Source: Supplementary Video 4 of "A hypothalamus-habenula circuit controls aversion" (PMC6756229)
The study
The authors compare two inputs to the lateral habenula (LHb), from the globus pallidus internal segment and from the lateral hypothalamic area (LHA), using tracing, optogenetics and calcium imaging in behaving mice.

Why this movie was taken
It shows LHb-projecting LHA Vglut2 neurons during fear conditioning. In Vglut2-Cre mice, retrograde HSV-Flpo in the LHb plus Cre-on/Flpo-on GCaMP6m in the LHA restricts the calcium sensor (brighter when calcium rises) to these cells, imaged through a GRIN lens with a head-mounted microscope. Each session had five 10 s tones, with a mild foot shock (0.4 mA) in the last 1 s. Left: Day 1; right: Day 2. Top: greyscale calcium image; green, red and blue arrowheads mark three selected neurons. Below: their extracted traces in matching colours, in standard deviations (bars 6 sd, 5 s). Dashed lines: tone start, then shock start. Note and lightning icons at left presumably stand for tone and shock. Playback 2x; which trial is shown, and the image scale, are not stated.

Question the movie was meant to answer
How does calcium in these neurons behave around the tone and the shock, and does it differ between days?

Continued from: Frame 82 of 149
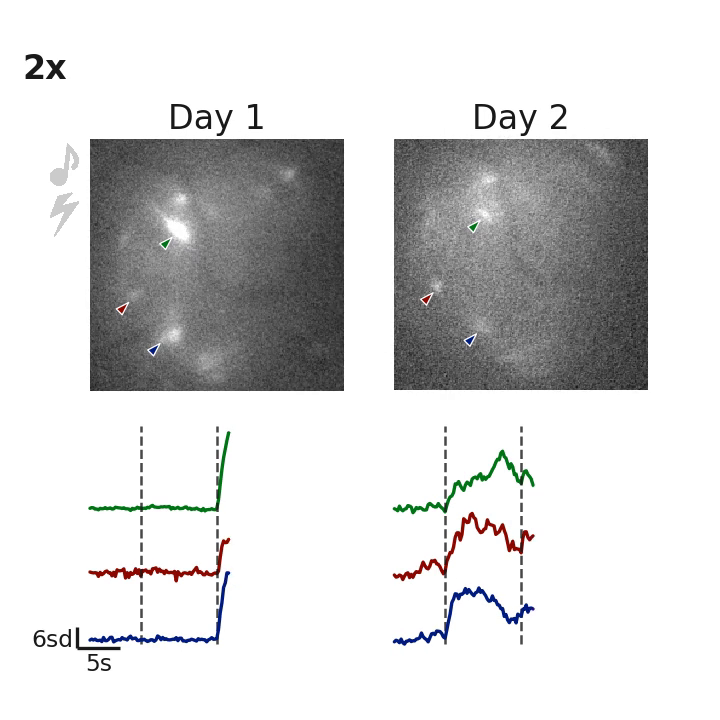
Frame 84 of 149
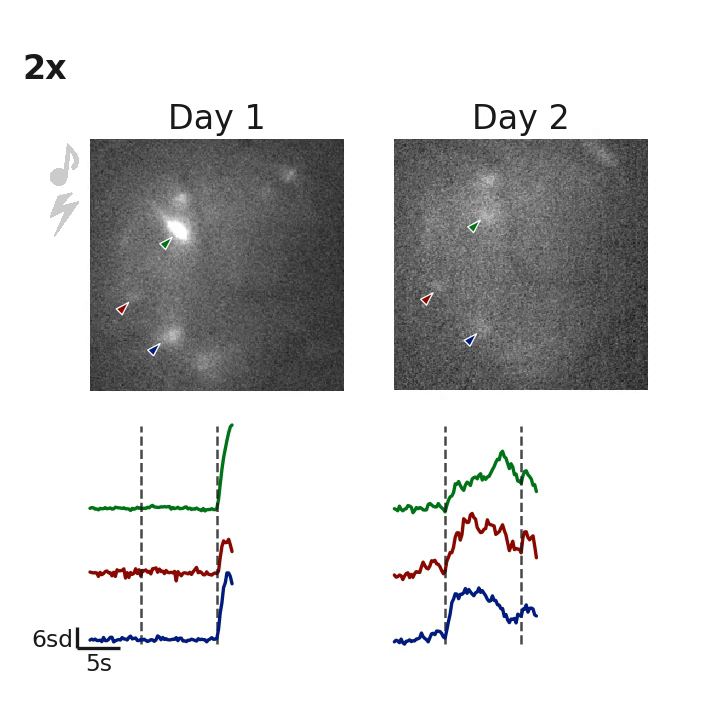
The Day 1 neurons diverge further as the shock response starts to subside, now about 0.7 s after shock offset. The top cell adds another 2–3 sd, to about 25 sd above baseline, before its rise slows, and its soma stays intensely bright. GCaMP6m lag alone now explains this late rise less well, so the cell probably kept firing for some time after the shock. The middle and bottom cells instead lose about 3 sd each, to roughly 6–7 and 17 sd, and the bottom soma dims, as expected if clearance now exceeds calcium entry.

On Day 2 calcium falls in all three marked cells. The middle one drops fastest, from about 11 to 5 sd above tone onset, and its soma nearly vanishes; top and bottom lose about 2 sd each. Their levels are now at or below those just before the shock, so the drive sustained during the tone is probably ending too. The haze dims as well, so shared background may steepen these falls.

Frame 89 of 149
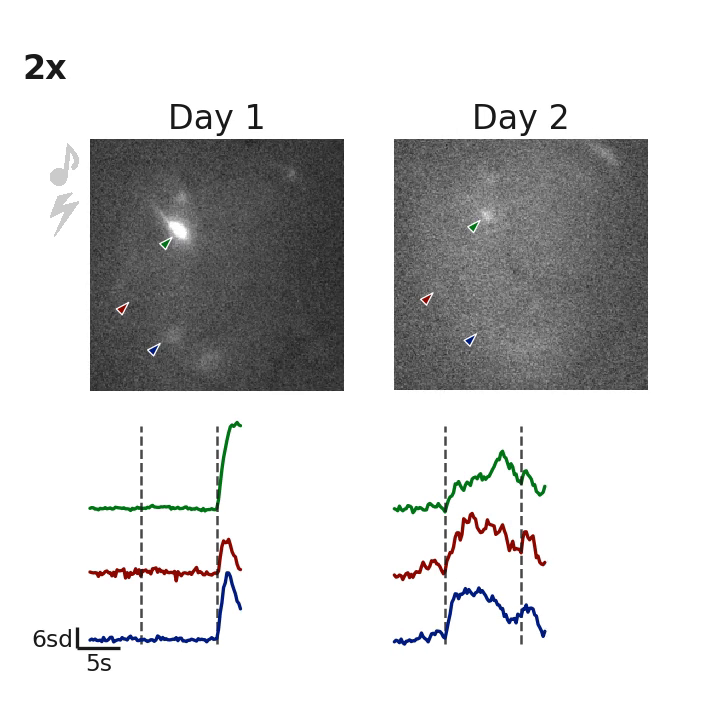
On Day 1 the shock leaves a persistent trace in one neuron while its neighbours return toward rest, now about 1.7 s after shock offset. The top cell stops climbing and holds near 25 sd for about a second, its soma and a thin process, probably a dendrite, still bright. Without new calcium entry GCaMP6m should have dimmed, so the cell probably keeps firing through afterdischarge or lasting excitatory input, although sensor saturation could also flatten its peak. The middle cell drops to about 1 sd and the bottom to about 9, roughly half its peak, with its soma fading. That pace fits clearance after firing largely stops. The divergence further argues against shared motion.

On Day 2 calcium keeps falling, the bottom cell nearly to its tone-onset level, before all three traces turn up slightly. The top soma re-emerges and its trace regains about 2–3 sd, so its drive had not simply ended, as I suggested. The haze brightens too, so shared background may lift the other two.

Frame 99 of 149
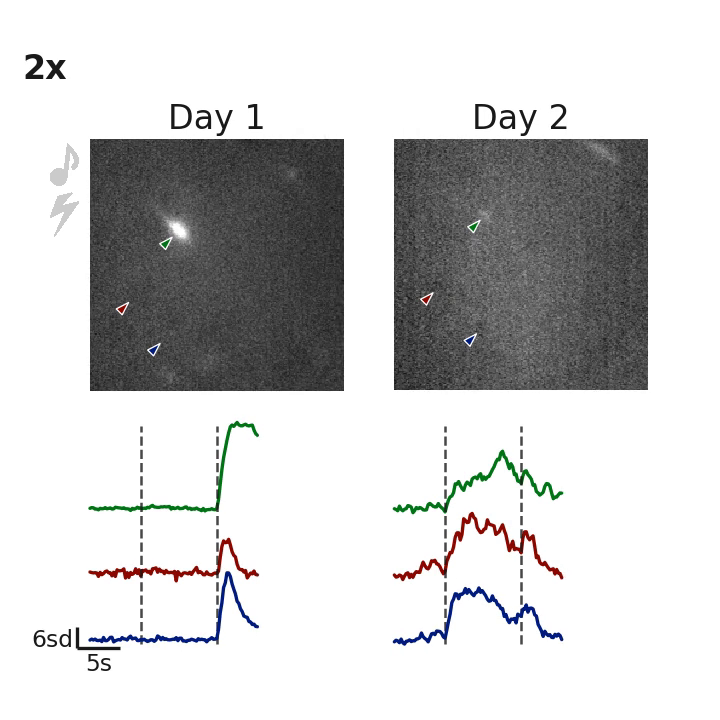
The neurons are now settling after the shock at different rates, about 3.7 s after its offset. On Day 1 the top cell holds near 25 sd until about 3.3 s, then loses roughly 3–4 sd in the last 0.4 s as its soma and process dim. That pace resembles the bottom cell's decline, so sustained firing may have just stopped. Calcium draining from above the sensor's range could also hold a plateau and then let it fall. The bottom cell drops from 9 to about 4 sd, halving in under 2 s, as expected from clearance with little new spiking. The middle cell is back at baseline.

On Day 2 the top cell's rebound was a brief burst: its soma flares, then fades, and its trace ends about 4–5 sd above tone onset. The middle and bottom cells fall to about tone-onset level, so their upturn in my last note was not sustained. Lingering activity is therefore cell-specific on both days, not an equal population-wide response.

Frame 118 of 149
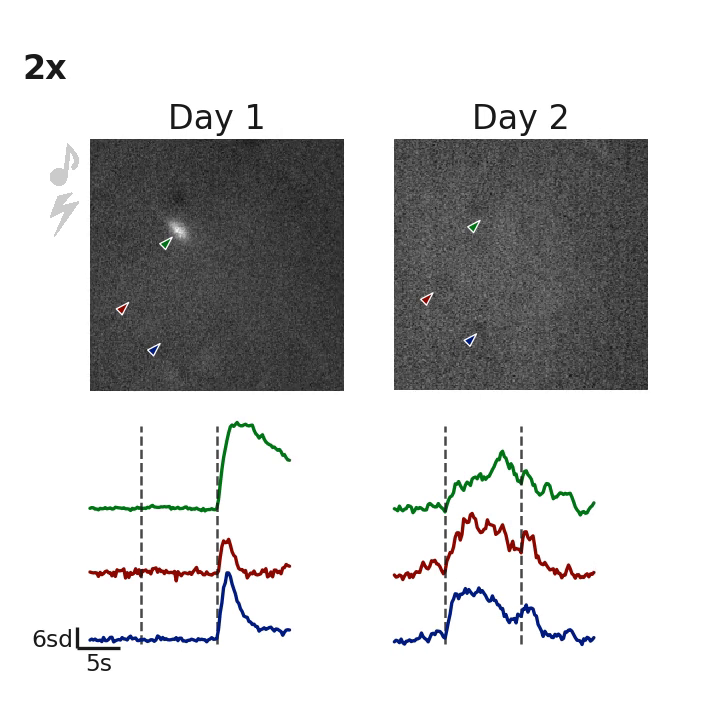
The shock-driven activity is draining away on both days, now about 7.5 s after shock offset, with one Day 1 neuron lagging far behind. The top Day 1 cell declines steadily from about 22 to 14–15 sd above baseline over 3.8 s, and its process fades while the soma stays visible. Its neighbour, the bottom cell, halved in under 2 s, so I was wrong to liken the two declines. Firing in the top cell probably tapers rather than stops, although slow clearance of a large calcium load would look similar. The bottom cell levels off near 3 sd, perhaps from weak residual spiking.

On Day 2 the top cell holds at about 5 sd until nearly 5 s after offset, then drops within about a second to just below its tone-onset level. A dark patch replaces its soma, supporting the idea that such patches are quiet cells below their reference calcium. In the last second the patch fills in and the trace regains about 2 sd while the haze dims, so a little activity may be returning. The other two cells make small bumps before the top one drops. Their sites brighten faintly without any matching rise in the haze, so weak firing in these cells is at least as likely as shared background.

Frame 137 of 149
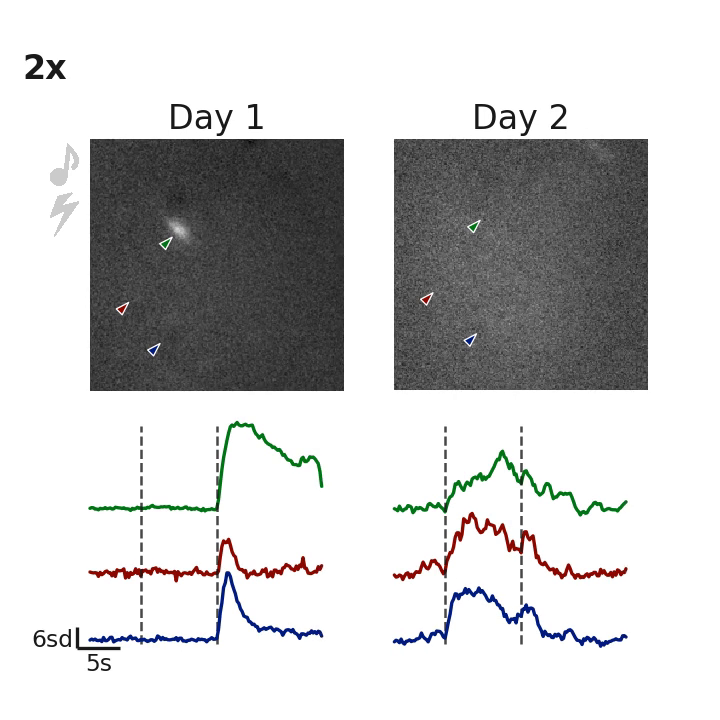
The top Day 1 neuron probably fires again late in its long shock response, while the rest of the population stays near rest. It falls to about 13 sd above baseline, then recovers from about 9 s after shock offset to about 15 sd and stays there for more than a second. Its soma dims and then brightens again by roughly 30–40% in step. A rise needs fresh calcium entry, so slow clearance of a large load, which I left open, cannot explain the whole tail.

The trace then drops to about 7 sd within a second, much of it in a single step. The soma dims only by about a fifth and neither shifts nor blurs, so the step exceeds what the cell itself shows. GCaMP6m would not clear that fast either. Signal extraction probably exaggerates the drop, and the cell need not have stopped firing. The bottom cell drifts to about 2 sd. The middle one shows only small bumps without a visible soma.

On Day 2 all three cells hover near tone-onset level. The top one ends with a rise of about 2 sd. The haze brightens too, but the dark patch at this cell fills in beyond its surroundings, so some calcium of its own may be returning. The other two barely change.

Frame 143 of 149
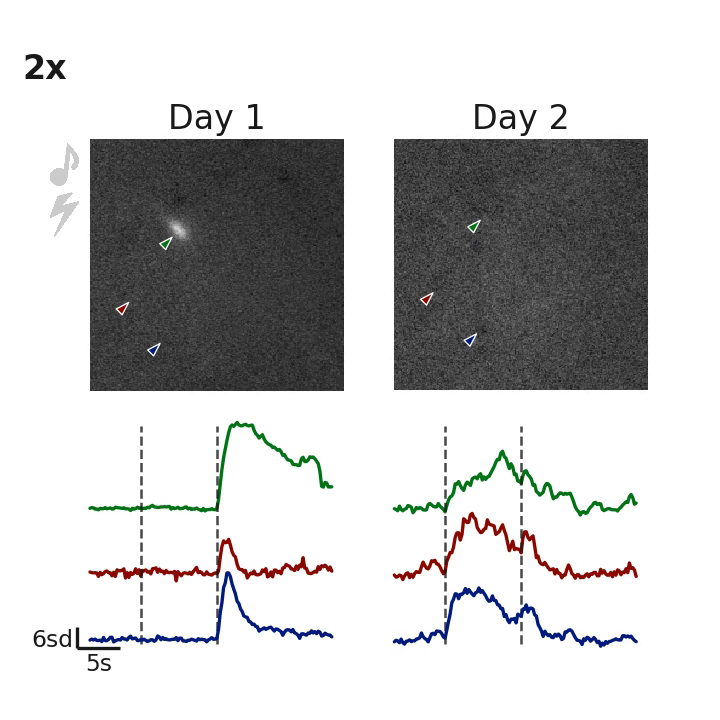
The Day 1 top neuron is still active: its trace settles at about 6–7 sd above baseline and holds there for roughly a second, until about 12.5 s after shock offset. Meanwhile its soma brightens by about a quarter, back to nearly its strength before the abrupt drop, then dims again. The cell's fluorescence and its extracted trace therefore part company here. The soma suggests another brief bout of calcium entry, and the low plateau probably reflects how the trace was extracted more than a lower firing rate. The bottom and middle cells stay within about 1–2 sd of baseline.

On Day 2 the top neuron rises to about 4–5 sd above tone onset and falls back to about 3, while a faint brightening appears beside its arrowhead for about half a second and then fades. The haze is already dimming as this happens, so a brief weak burst in this cell is more likely than shared background. The middle trace makes a smaller bump at the same moment, its site brightening only fleetingly, so a shared weak input is possible.

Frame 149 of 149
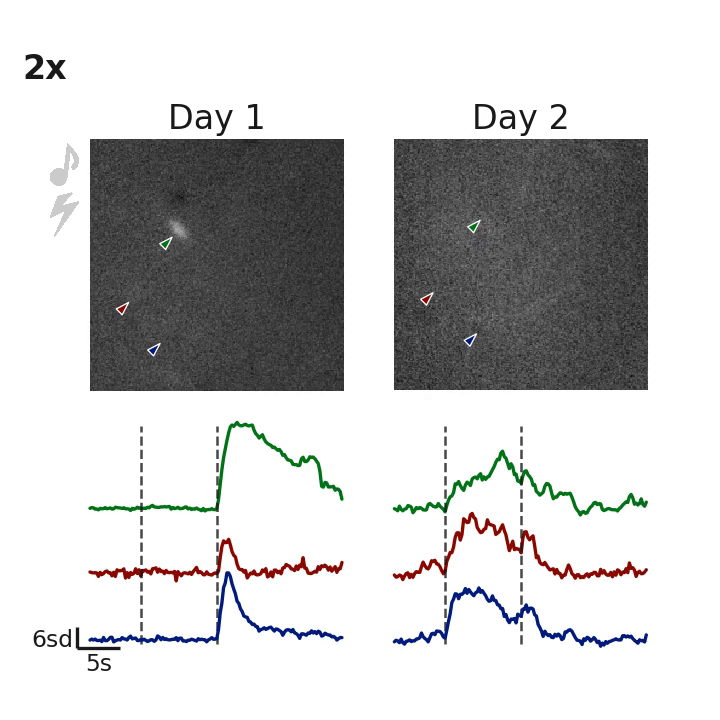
The last strongly active Day 1 neuron is nearing rest about 14 s after shock offset. The top cell's calcium slips from about 6–7 to 3–4 sd above baseline, and this time its soma dims with the trace, by about a third, mostly in the final half second, though it remains visible. Its late firing is therefore probably ending. The middle cell's small final rise shows no soma, so renewed firing there is doubtful. On Day 2 the three cells stay within about 2–3 sd of tone-onset level, and any slight last upturn accompanies brighter haze without somata.

Across this trial pair, the marked neurons respond to the shock but not the tone on Day 1, though a transient paling of the field and an unmarked patch point to weak tone activity elsewhere. On Day 2 the tone recruits them before a smaller added rise at shock. That fits learned threat prediction reaching the habenula. However, the Day 2 cells are already weakly active before the tone, and three selected cells, an unstated trial and no unpaired-tone control leave sensitization or arousal possible. Scaling in sd prevents comparing amplitudes between days.

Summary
Glutamatergic lateral hypothalamic neurons projecting to the lateral habenula raise calcium when they fire. From other work, most such cells tested are excited by foot shock, and their output drives the habenula (PMC5606847). On Day 1 the three marked cells stay flat through baseline and tone (0–15 s into the traces; tone at about 6 s), although the field pales briefly about 2 s into the tone and one unmarked patch brightens. The shock at 15 s lifts all three within about 0.4 s. The middle cell peaks near 10 sd and is back near baseline about 2 s after shock offset. The bottom cell reaches about 20 sd and falls to 4 sd by about 4 s. The top cell reaches about 25 sd and is still raised 14 s after offset, probably through continued firing.

On Day 2 the marked cells are weakly active before the tone, then climb within about 0.6 s of its onset. The bottom cell plateaus from about 1 s, the middle peaks at about 3 s, and the top peaks near 6.8 s. All decline before the shock, which adds a small, brief rise. Middle and bottom return to tone-onset level within about 4 s of offset, the top by about 6 s, with a weak later burst.

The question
The movie answers partly. In the trials shown, the marked cells respond to shock but not tone on Day 1 (flat at frames 41–75, rising at 76–84). On Day 2 the tone recruits them (frames 33–67) before a smaller added rise at shock (76–78). The pattern differs within each day: the shock dominates Day 1 and the tone Day 2 in these cells, which separate sd scaling cannot create. This fits learned threat prediction. From other work, habenular neurons acquire a response to an aversion-predicting cue within a few pairings (PMC5469615). The movie does not prove learning, because sensitization, arousal or movement remain possible without an unpaired-tone control, and the Day 2 cells stir before the tone. Nor was the Day 1 tone without any effect, since the field then paled by about a third as much as at shock (frames 36–45). Absolute amplitudes cannot be compared between days. Three selected cells, unstated trials and unconfirmed cell identity across days limit generality.

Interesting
1. The top Day 1 neuron stays active long after a 1 s shock, and its soma rebrightens from about 9 s after offset and again at about 12 s (frames 124–140). Persistent input or intrinsic afterdischarge could prolong an aversive signal. I am fairly confident of renewed calcium entry, less so of the cause. The trace's abrupt halving (frames 135–138) is not matched by the soma, so it should not be read as firing stopping. Raw soma fluorescence beside the extracted trace would test that. Slice recordings with synaptic blockers, and in vivo electrophysiology, could identify the cause.

2. The Day 2 cells divide up the tone: one responds early and holds, one peaks early in the cue and one peaks late, yet all wane before shock (frames 41–75). They could encode cue detection and anticipation separately, or follow freezing. My confidence is low from one trial. Many trials with varied tone lengths, omitted shocks and scored behaviour would test this.

3. On Day 2 an unmarked cell above the top neuron brightens more at shock than at any time in the tone, and it stays distinct as the haze clears (frames 76–84). Another just below the top neuron lights up late in the tone (57–64) but hardly at shock. Shock-preferring and cue-preferring cells may coexist, but haze, display saturation and flinching make me cautious. Motion-corrected, background-subtracted recordings of all cells, tracked across days with unsignalled shocks included, could decide.

4. Before the Day 2 tone, several marked cells brighten weakly at their own sites (frames 17–27), unlike on Day 1. Expectation of shock in a familiar place, or general arousal, could do this. My confidence is moderate that the signal is cellular and low on its meaning. Comparing baseline activity across trials, and in a safe context, would test it.

